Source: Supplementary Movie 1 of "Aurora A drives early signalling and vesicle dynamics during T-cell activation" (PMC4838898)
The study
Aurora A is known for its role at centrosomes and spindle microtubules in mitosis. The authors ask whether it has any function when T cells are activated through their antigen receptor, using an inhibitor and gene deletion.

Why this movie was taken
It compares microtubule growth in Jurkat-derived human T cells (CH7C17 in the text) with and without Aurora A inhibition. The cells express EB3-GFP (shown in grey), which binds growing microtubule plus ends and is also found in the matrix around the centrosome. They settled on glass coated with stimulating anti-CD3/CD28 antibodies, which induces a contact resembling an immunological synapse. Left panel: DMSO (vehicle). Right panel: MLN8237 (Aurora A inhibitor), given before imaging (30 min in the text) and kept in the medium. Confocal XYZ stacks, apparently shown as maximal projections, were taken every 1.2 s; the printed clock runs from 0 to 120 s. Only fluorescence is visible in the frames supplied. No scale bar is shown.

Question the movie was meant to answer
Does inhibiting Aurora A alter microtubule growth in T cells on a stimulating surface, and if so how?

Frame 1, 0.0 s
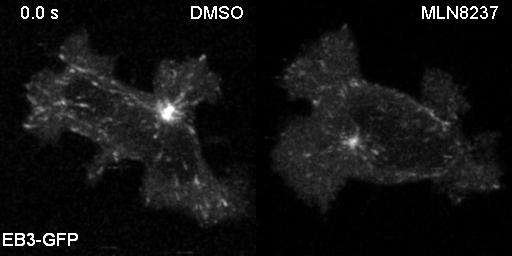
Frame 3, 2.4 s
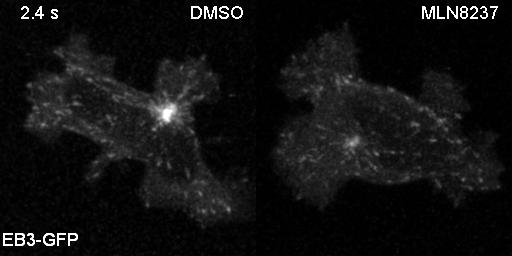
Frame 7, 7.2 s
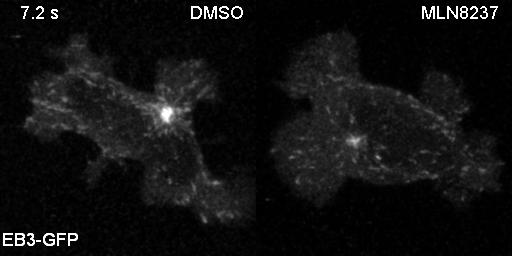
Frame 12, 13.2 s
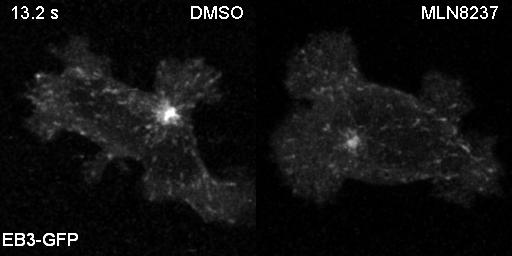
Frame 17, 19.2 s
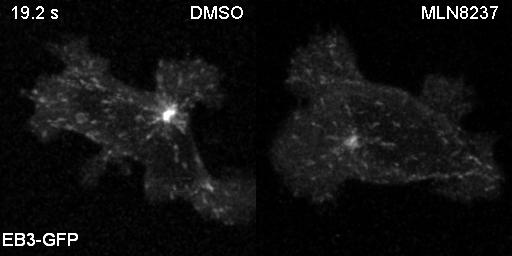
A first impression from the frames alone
Several vehicle lobes become rounded and nearly comet-free beside a comet-rich body. The small protrusion below the body begins as a narrow finger containing EB3 streaks, becomes hooked near 40-50 s and ends as a rounded lobe with diffuse EB3 and few distinct comets. The upper far-end lobe and rounded part of the lower lobe also become mainly diffuse, while comets run along the body edge at their bases. Growing tips therefore seem to be deflected or kept out of some lobes, although the lobe beside the centrosome still admits them. In other cells, actin arcs and retrograde flow can keep microtubules out of lamellae, so a growing actin barrier is a plausible guess. Thin lobes lying partly outside the best focus could also lose comets.

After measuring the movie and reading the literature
Some T-cell lobes receive fewer growing microtubule tips
In one stimulated T cell, two lobes that lie around a corner from the centrosome held fewer growing microtubule tips than the body throughout two minutes, and a third small lobe became sparse as it spread; the cause is untested, but simple cell shape may explain part of it.

What cannot be tested comes first: no movie combines EB3 with actin, lobe thickness is unknown, and the leading explanation failed its weak second-cell test. Causes are therefore inferred.

A T cell settling on an activating surface sends out lobes while one centrosome launches most growing microtubule tips. The first reader saw several vehicle-cell lobes become smooth and nearly free of EB3 comets, and suggested that tips are deflected or kept out, perhaps by actin.

In this one cell, two of three named lobes are comet-poor throughout: about 1 to 2.5 comets per 1000 pixels against about 5 in the body and centrosome-side lobe. Artificial comets were recovered about as well there as elsewhere, so dim signal does not explain it. The change with time is weaker. The upper lobe dips by half and partly recovers; the lower lobe has no trend. Only the small protrusion ends clearly poorer than it began, while doubling in area at roughly constant comet number; before frame 60 it matches the body at the lower detection threshold. Single comets do enter the upper lobe.

Geometry accounts for part of this. Pixels that no straight line inside the vehicle cell connects to the centrosome hold a fifth to under a half as many comets as visible ones at equal distance (75-150 px, threshold 12). The lower lobe is almost wholly hidden, the upper one partly and increasingly. At the upper base, streaks appear to run straight on into the lobe's left margin, with no turn seen; angles were not measured.

Several measurements go against geometry. The MLN8237 cell shows no hidden/visible difference, though little of it is hidden, and two of its five lobes are poor while mostly in view. The small protrusion is in view too. Visible parts of the poor lobes are still below body density, and the upper lobe does not lose comets as it becomes more hidden. Hidden pixels are also mostly the lobes themselves. Actin, lobe thickness and dilution stay open. Supplementary Fig. 2a shows diffuse lobe material above the comet-rich slices; a comet-poor TIRF crescent shows that such zones can also lie near the glass.

The parts of the paper I read measure whole cells, not lobes. In dendritic cells, protrusions left behind by the centrosome are known to lose EB3 comets (PMC7265309); a single-cell T-cell example is what remains new. The deciding experiment is EB3 with F-actin in lobes in direct view of the centrosome, at matched distance and thickness.

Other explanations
Actin barrier or retrograde flow at lobe bases (about 0.3), untested. For: poor lobes in sight of the centrosome; most tracks near a base do not enter; a comet-poor TIRF crescent in 1 of 2 TIRF cells. Against: no bending seen at the upper base, comets do enter, no lasting increase in exclusion in two of three lobes.
Lobe thickness, height and projection (about 0.2), untested in this cell. For: maximum projection sums comets over more depth in the body; Supplementary Fig. 2a shows diffuse lobes above comet-rich basal slices. Against: artificial comets are recovered in the lobes, so brightness is not limiting; the centrosome lobe is of similar brightness (34-36 vs 24-35 grey levels) and rich. This does not exclude depth.
New membrane not yet filled (about 0.08 as the main cause; likely for the small protrusion). For: doubled area at roughly constant count. Against: upper and lower lobes are already poor at the start and the lower is not expanding.
Detector or bleaching artefact (about 0.02). Against: injection test, false peaks, steady control regions.

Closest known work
PMC7265309 (opened, passages), nearest: in dendritic cells with EB3-mCherry, comets come almost only from the centrosome, and their number and reach fall in the losing protrusion once the centrosome passes the junction. Same: comet content of a protrusion depends on its relation to the centrosome. Differs: T cell on a coated surface, centrosome almost fixed, upper and small lobes enlarge and do not retract. What is left as new: only a one-cell example in a synapse-like contact. PMC8966475 (opened, passages): EB3 tracking in cytotoxic T cells by TIRF; no lobe analysis in the passages read. PMC9592083 (opened, passages): microtubules restrict actin at the B-cell synapse; no EB3 comets in the passages read. Not opened, abstract openings only: PMC5560663 (T-cell actomyosin arcs), PMC2535565 (actin-flow zones).

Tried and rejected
Lasting loss of comets as a general rule: seen in 1 of 3 lobes, there mostly dilution. Detector failure in dim lobes: rejected by injected comets (the first attempt, a check, gave no output). Distance from the centrosome alone: rejected in the vehicle cell. Geometry as the complete answer: rejected. In the MLN8237 cell the other three lobes are near its body (top left 2.3-3.4, left 2.0-2.8) or richer (lower right 2.9-5.0), so lobes as a class are not poor. Not done: bending angles, formal statistics, comet counts in movies 2-4. Literature searches found no T-cell paper on comet-poor lobes; a limited search.

